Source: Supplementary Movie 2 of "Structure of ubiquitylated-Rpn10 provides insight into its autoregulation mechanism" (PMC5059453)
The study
The authors built a genetic selection for ubiquitylation in E. coli. One half of a split mouse DHFR is fused to ubiquitin and the other to a substrate (Rpn10 or part of it); E1, Ubc4 (E2) and Rsp5 (E3) are co-expressed. Joining of the halves is meant to give resistance to trimethoprim, which inhibits bacterial DHFR.

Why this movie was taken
It is the non-selective plate (handwritten "NO TRIM", 19.5.2015), the companion to a trimethoprim plate. E. coli W3110 cultures, adjusted to OD600 0.3, were spotted (2.5 µl) on minimal Davis agar and scanned at 26 °C on an office scanner. Greyscale, no fluorescent marker. Labels, left: DHFR, full-length Rpn10, UIM, vWA, T173,175R, I147A, Q149A, Q149R (vWA-domain mutations); right: DHFR, vWA, ΔE1,ΔE2 (incomplete apparatus), Ub L8E,I44E,V70D, then I44E and H68A (probably ubiquitin mutations). Spots lie beside their labels; neighbouring plates show at the bottom. Methods give 30 min between scans, the figure legend 1 h; no clock or scale bar.

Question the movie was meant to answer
Without trimethoprim, how does growth compare between the strains over time?

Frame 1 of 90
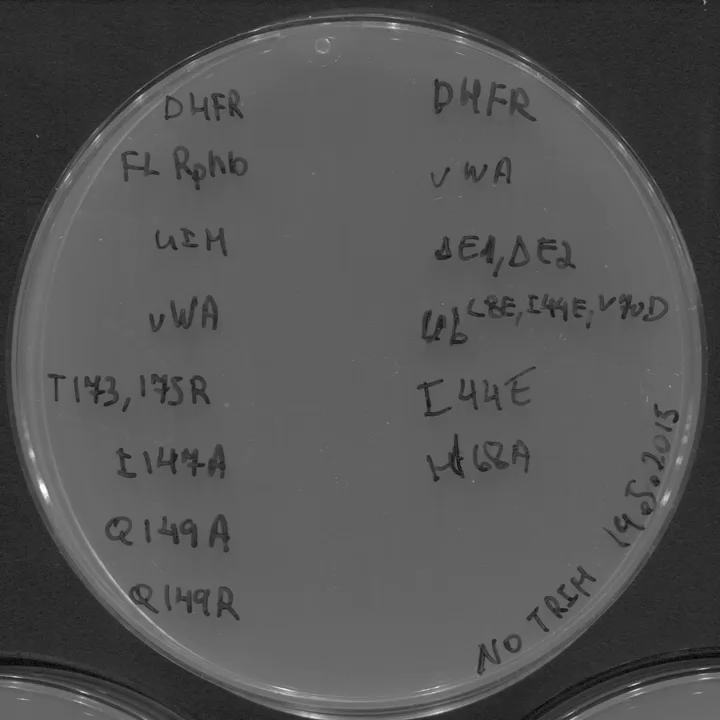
Most spots on this plate should hold E. coli carrying a version of the ubiquitylation circuit: E1 activates ubiquitin, Ubc4 carries it, and Rsp5 helps transfer it to Rpn10. Because ubiquitin and Rpn10 each bear half of mouse DHFR, that covalent link should bring the halves together into a working enzyme. The spots labelled DHFR probably carry intact mouse enzyme instead, since on the companion trimethoprim plate they are by far the first to grow. DHFR regenerates tetrahydrofolate, which cells need to make thymidylate, purines and some amino acids, a need that matters greatly on minimal agar. Trimethoprim binds bacterial DHFR about 100,000 times more tightly than the eukaryotic enzyme [PMC11765544], so with the drug growth should depend on the mouse enzyme. Here the drug is absent, so the cell's own DHFR should suffice and even ΔE1,ΔE2 should be able to grow. The plate therefore asks whether the strains differ for other reasons, such as inoculum size, the burden of expressing the proteins, or toxicity of a mutant.

At the start, no strain has formed a visible lawn: the agar beside every label is as uniform as the empty agar. A 2.5 µl drop at OD600 0.3 probably delivers several hundred thousand cells, too thin a layer to scatter enough light for the scanner. The blank agar thus cannot distinguish lagging cells from dividing ones, or rank the strains.

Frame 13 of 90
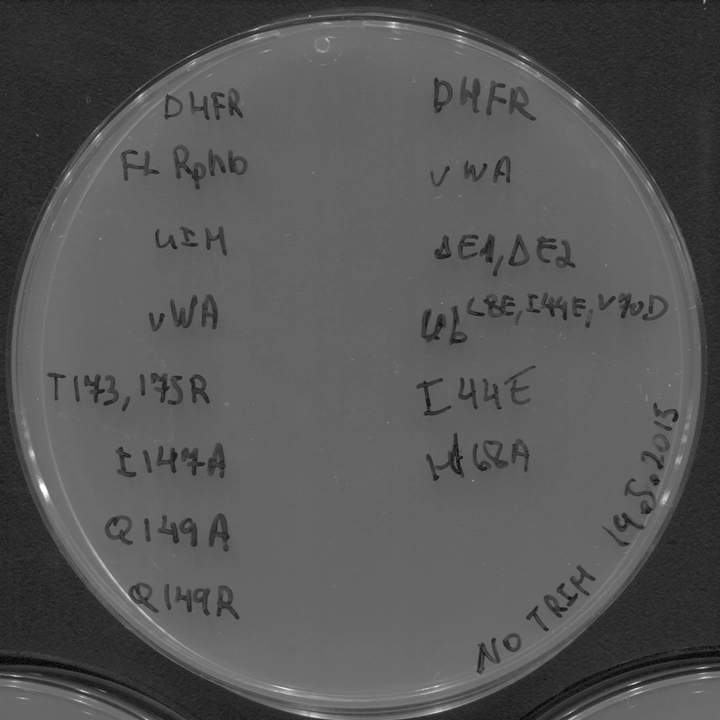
The cells have begun to build up, but no strain has yet made a lawn that stands out by eye, twelve scan intervals on (6 h at 30 min per scan, 12 h at 1 h). Averaged over the last three scans, nine of the fourteen spots scatter barely more light than blank agar: UIM, both vWA spots, T173,175R, Q149A, Q149R, ΔE1,ΔE2, the triple ubiquitin mutant and I44E. Both DHFR spots, full-length Rpn10, I147A and H68A still match the empty agar. The cells are probably adapting to minimal medium, making their own amino acids and nucleotides, and then dividing slowly at 26 °C.

If each drop holds several hundred thousand cells, they would at first cover less than a tenth of the spot, so several doublings must pass before they form a layer that scatters enough light. The delay therefore fits ordinary growth near or below detection and is no sign of toxicity. The signal is too close to the noise to rank most strains, though it suggests that the DHFR strains and full-length Rpn10 are not among the leaders.

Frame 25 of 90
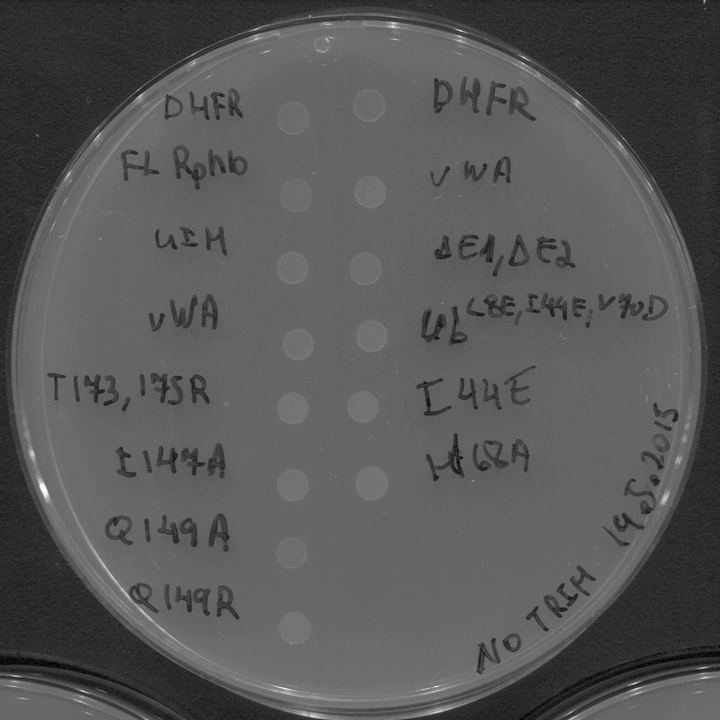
The cells in all fourteen spots have now multiplied into visible lawns, so each strain can make the folate products it needs without trimethoprim. Faint discs emerge about 13 to 17 scans after the start (6.5-8.5 h at 30 min per scan, 13-17 h at 1 h), and their scattering then doubles roughly every three scans. ΔE1,ΔE2 rises with the rest, which fits the bacterial DHFR sustaining growth whether or not ubiquitin is joined to Rpn10.

No mutant is strongly toxic, but the lawns differ about twofold in density. I44E, T173,175R, H68A, the triple ubiquitin mutant and right-hand vWA are densest. Both DHFR controls and full-length Rpn10 are thinnest, trailing the others by about three scans, or roughly one doubling; Q149A trails less. The two DHFR spots agree within about 10%, as do the two vWA spots, so the delay belongs to the strain or its culture rather than to chance at one spot. About half as many viable cells, a longer lag or an expression burden could cause it. The late drops also covered about 15% more agar, which thins the layer but explains only part of the gap. Because the DHFR controls are among the slowest, the delay does not track ubiquitylation.

The discs gain density without widening, so the cells are filling the original drop area. Their slightly denser rims probably reflect cells carried outward as the drops dried, or better nutrient supply at the edge.

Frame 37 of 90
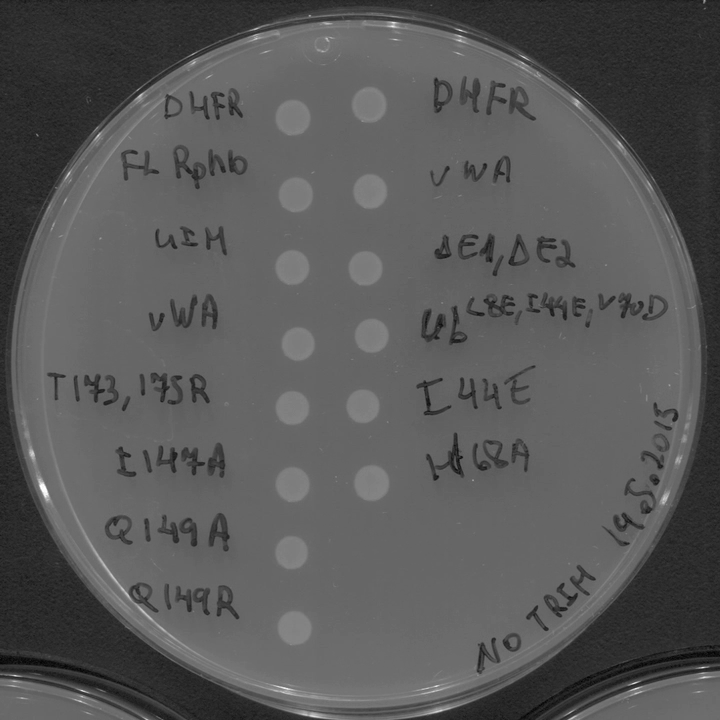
All fourteen lawns keep thickening, more than doubling their average density over twelve scan intervals. Q149A joins the main group, while full-length Rpn10 and both DHFR controls narrow the gap but remain the three thinnest lawns. Their delay stays at about three to four scans at successive densities, so they are probably following much the same growth curve from a later start: fewer viable cells or a longer lag would do this. The gap in density shrinks mainly because the leaders slow first. ΔE1,ΔE2 and the ubiquitin mutants thicken at least as fast as the DHFR controls, so neither lacking the conjugation machinery nor altering ubiquitin has an obvious cost here.

Density rises fastest up to about frame 31 and then more slowly. The cells are probably leaving exponential growth as crowding limits glucose within and beneath the lawn and oxygen inside it. Thick layers also scatter less additional light per added cell, which could exaggerate both the slowdown and the convergence.

The centres fill in and the rims stand out less, while the lawns widen by only about 3%: most visible growth is still thickening within the original drop.

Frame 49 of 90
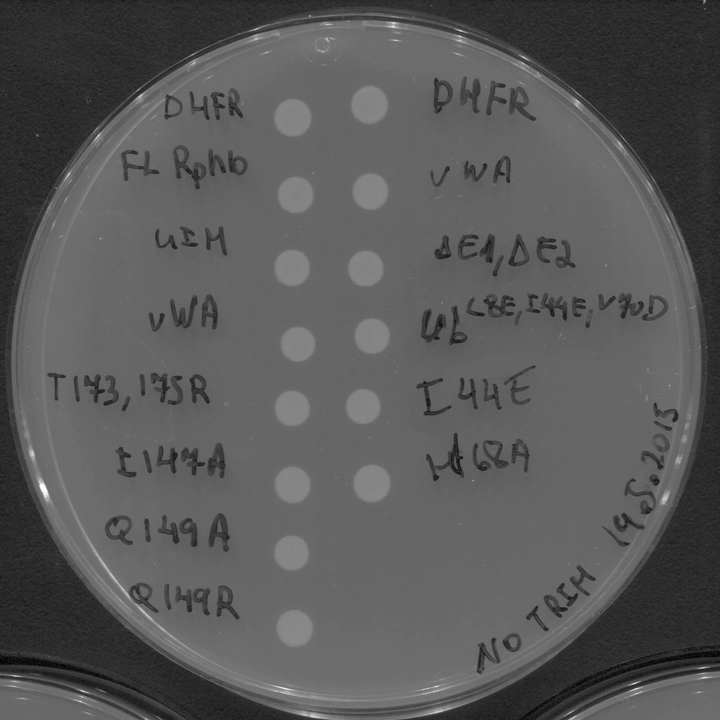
The cells are now adding biomass more slowly inside the lawns and have begun to spread at their edges. Over twelve scan intervals interior density rises by about a quarter, after more than doubling in the interval before, while the lawns widen by about 4%. The DHFR controls have drawn level with most strains and full-length Rpn10 remains slightly the thinnest. Cells in each lawn are probably limited by glucose diffusing up through the agar and oxygen from above. Since thick lawns also saturate the scattering signal, some growth could continue unseen.

Edge cells border unused agar and push outward slowly, as expected for E. coli that does not swim across a firm surface. In all twelve lawns that face a partner across the plate, the side facing open agar advances further than the side facing the partner. Q149R, alone at the end of its column, widens most, by about 7%. This suggests that neighbouring lawns already draw down a shared nutrient or release something inhibitory.

ΔE1,ΔE2 and the ubiquitin and vWA mutants match the DHFR controls, supporting comparable growth capacity without the drug. This late similarity is weaker evidence about growth rate, because slowing growth brings fast and slow strains to similar densities; the earlier rise is the better comparison.

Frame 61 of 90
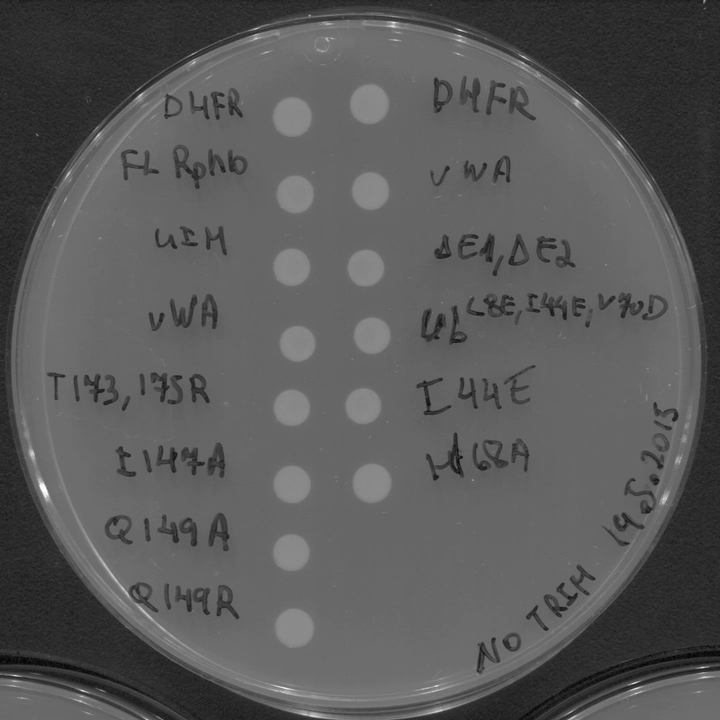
Growth now shifts from thickening to spreading. Over twelve more scan intervals the lawn interiors gain about 10% in density, still clearly more than scan-to-scan variation, and every lawn widens, by about 4% on average. Most interior cells are probably slowing toward stationary phase, living on little glucose or oxygen, while edge cells divide onto unused agar. Growth hidden by saturated scattering cannot be excluded.

The amount of widening follows position more than genotype. Q149R, with one close neighbour, widens by about 6%, whereas left-hand vWA and I44E in the middle of the array widen by about 3%. In all twelve facing lawns the outer side advances roughly twice as far as the inner side, while Q149R, with no lawn opposite, spreads about equally all round. Neighbouring lawns therefore probably compete for a diffusing nutrient, or inhibit each other through acid or other waste. Interior density does not show this pattern, so supply within each lawn probably limits thickening.

No strain visibly thins, as extensive lysis might cause, and no denser sectors of faster-growing variants appear. The vWA and ubiquitin mutants and ΔE1,ΔE2 thus show no late toxicity at this resolution, though plates like this do not report how many cells remain viable.

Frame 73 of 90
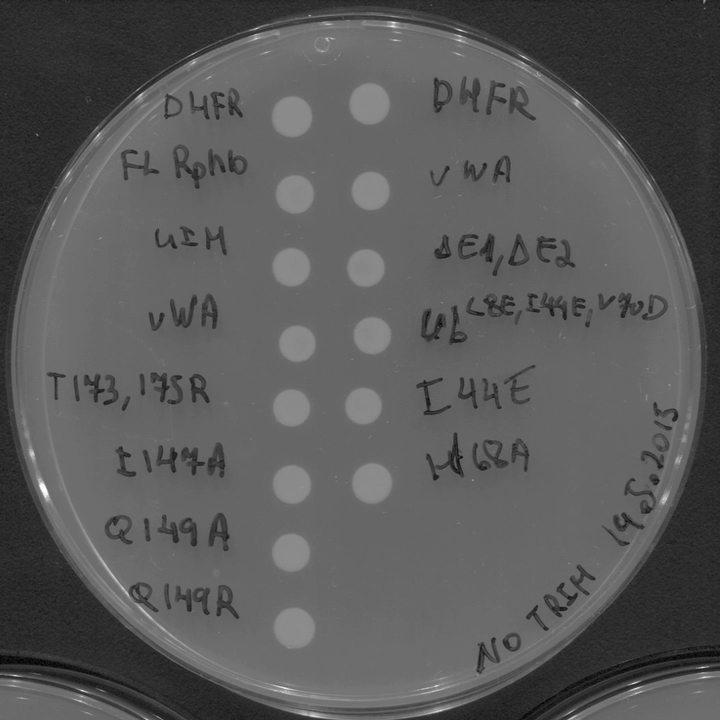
The lawn interiors approach a plateau while the edges keep growing: across another twelve scan intervals (6 or 12 h) interior density rises by only about 4%, but every lawn widens, by about 3% on average. Most interior cells are probably in stationary phase, spending what energy they obtain on maintenance, and much of the new visible biomass lies in a ring at the rim. Isolated E. coli colonies on glucose minimal agar behave similarly: they keep spreading while upward growth stalls, because glucose runs short inside the colony even when the agar beneath still holds some, and lack of oxygen makes this worse [PMC12106844].

Unused agar surrounds the array, and over this time glucose should diffuse several millimetres, about the gap between neighbouring lawns. The outer sides still advance about twice as far as the sides facing a partner, so the strip between the columns is probably depleted or acidified while the open agar still feeds the rim.

Full-length Rpn10 and ΔE1,ΔE2 keep centres a few per cent thinner, with a weaker version in left-hand vWA, UIM and the triple ubiquitin mutant. Full-length Rpn10 has a complete apparatus and ΔE1,ΔE2 does not, so this slight feature does not track ubiquitylation.

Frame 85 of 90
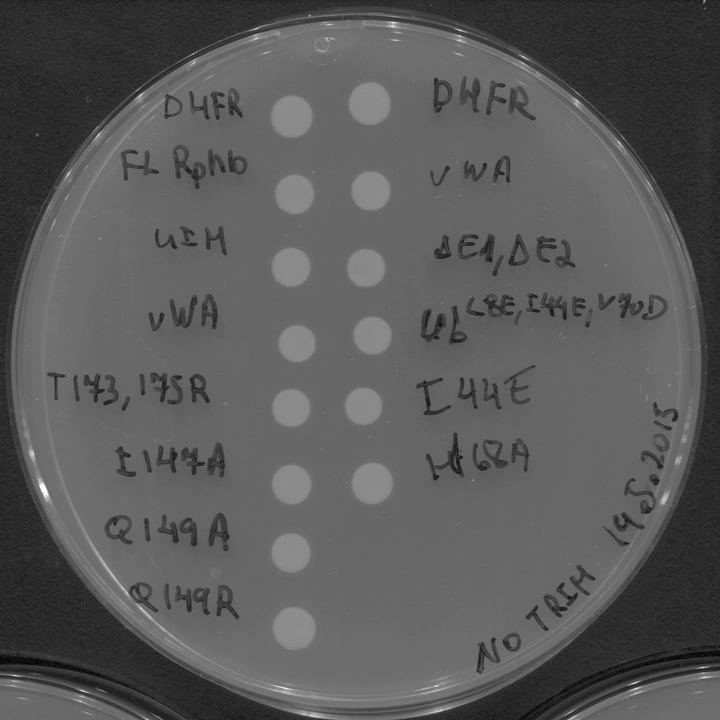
The lawns now grow almost only at their rims: over twelve more scan intervals interior density rises by about 2%, while every lawn still widens, by nearly 3% on average and by about 4% in Q149R. Outer sides again advance more than twice as far as sides facing a partner. Most interior cells probably remain in stationary phase. By now, 42 or 84 h after the start depending on the scan interval, no lawn shows the clearing expected from widespread lysis, although viability is not measured and E. coli colonies of this age can hide many dead cells in their starved interior [PMC12106844].

The useful comparison between strains therefore remains the earlier rise, when all lawns grew with only modest differences in timing; late width mostly reports position on the plate. If a strain grows poorly with trimethoprim, general toxicity is an unlikely cause, and too little working mouse DHFR would be the better explanation. That need not mean too little ubiquitylation: a mutation could also lower a fusion's abundance or stability without slowing growth here. L8, I44, H68 and V70 lie on the surface that most ubiquitin-binding domains recognise [PMC6681339], so the ubiquitin mutants may weaken non-covalent recognition, whereas ΔE1,ΔE2 lacks the conjugation machinery itself.

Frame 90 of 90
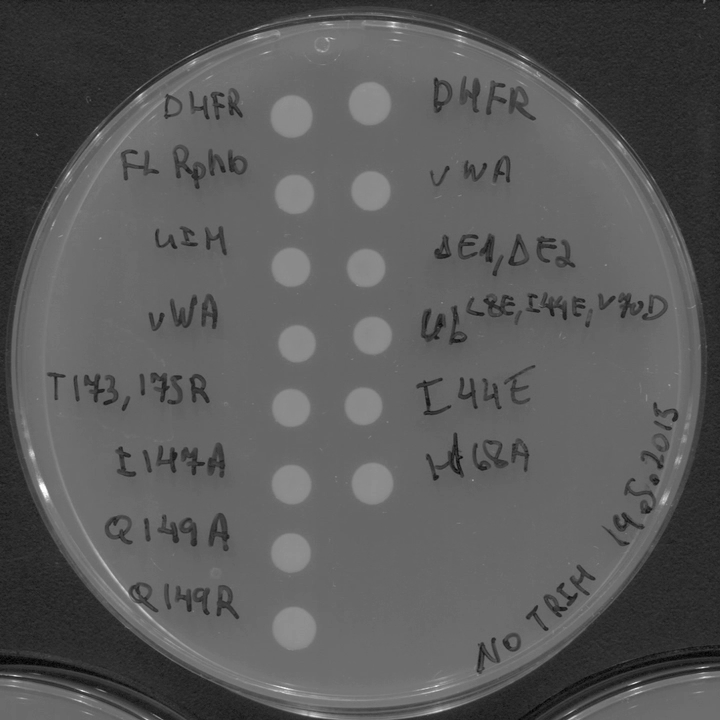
The lawns end the movie dense and still creeping outward: over the last five scan intervals interior density changes by less than 1%, while the edges advance by a further 1% or so, again mostly toward open agar. Most interior cells therefore probably remain in stationary phase and a thin rim keeps dividing, 44.5 or 89 h after the start depending on the scan interval.

Without trimethoprim, then, all fourteen lawns reach similar density after modest differences in timing, presumably because bacterial DHFR supplies their tetrahydrofolate. ΔE1,ΔE2 shows that this growth does not need the complete ubiquitylation apparatus.

Non-covalent ubiquitin binding by Rpn10 might also bring some mouse DHFR halves together, which is why ΔE1,ΔE2 is the key comparison under selection. On the companion trimethoprim plate ΔE1,ΔE2 forms no lawn, although here it grows as well as the others, so its failure there is not general sickness and binding alone appears too weak to rescue it. How far each mutation changes ubiquitylation rather than protein amount would still need protein measurements.

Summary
Most of the cells carry a circuit in which E1, Ubc4 and Rsp5 should join ubiquitin to Rpn10, bringing two mouse DHFR halves together. Without trimethoprim they presumably do not need it, because bacterial DHFR supplies tetrahydrofolate. Times assume 30 min or 1 h per scan.

The cells multiplied unseen at first, and faint lawns appeared about 13-17 scans after the start (6.5-8.5 or 13-17 h), then doubled in scattering roughly every three scans. All fourteen spots had lawns by frame 25 (12 or 24 h), thickened fastest until about frame 31 (15 or 30 h), then slowed. Interior density still rose by about 10% between frames 49 and 61 and only a few per cent afterwards, probably through limited nutrients or oxygen, although saturated scattering may hide growth.

From about frame 31 the lawns also spread. Their diameters grew by about 18% on average between frames 25 and 90 (13-30%), at a rate of roughly 4-11 µm per scan after frame 49 if the dish is 9 cm wide. The plateau therefore applies only to the interiors.

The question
All strains grow without trimethoprim and reach similar dense lawns, including ΔE1,ΔE2 and the vWA and ubiquitin mutants. Differences are mainly in timing: at frame 25 I44E, T173,175R, H68A, the triple ubiquitin mutant and right-hand vWA are densest, and both DHFR controls and full-length Rpn10 thinnest, about three scans behind. Q149A rejoins the others by frame 37 and DHFR by frame 49; full-length Rpn10 stays slightly thinner.

These delays are small beside the effect of the drug. On the companion trimethoprim plate DHFR rises on about the same schedule as here, but full-length Rpn10 and UIM come up roughly 25 scans later than on this plate, vWA later still, and ΔE1,ΔE2 forms no lawn. General growth defects cannot explain that order.

The movie answers clearly that no strain is severely growth-defective, but only partly whether growth rates are equal. Most strains have one spot (DHFR and vWA labels occur twice), starting cell numbers were not measured, and dense lawns may saturate the signal. It does not measure ubiquitylation.

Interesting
1. The lawns spread fastest into open agar. In all twelve facing lawns the outer side outruns the inner side, and Q149R, at the open end of its column, widens most and evenly all round. Competition for glucose, or acid from neighbours, probably slows the inner edges; I am confident of the pattern, less so of the cause. Isolated E. coli colonies are thought to expand at a rate set by mechanics rather than nutrients [PMC12106844], so crowding may change the limit here. Varying spot spacing, glucose and buffering would test it.

2. Both DHFR controls and full-length Rpn10 rise about three scans late, and the delay stays nearly constant while growth is fast. That fits a later start, such as half as many viable cells or a longer lag, better than slower growth. The two DHFR spots agree, but may come from one culture. Independent cultures with viable counts, and with expression induced or uninduced, would separate these.

3. Full-length Rpn10 and ΔE1,ΔE2 have centres a few per cent thinner, clearest around frames 61-73 and fading by frame 90; left-hand vWA, UIM and the triple ubiquitin mutant show it more weakly. Uneven drop drying, or local starvation or lysis with later filling, could cause this. Confidence is low. Repeated spotting in shuffled positions, with live/dead staining of centres and rims, would test it.

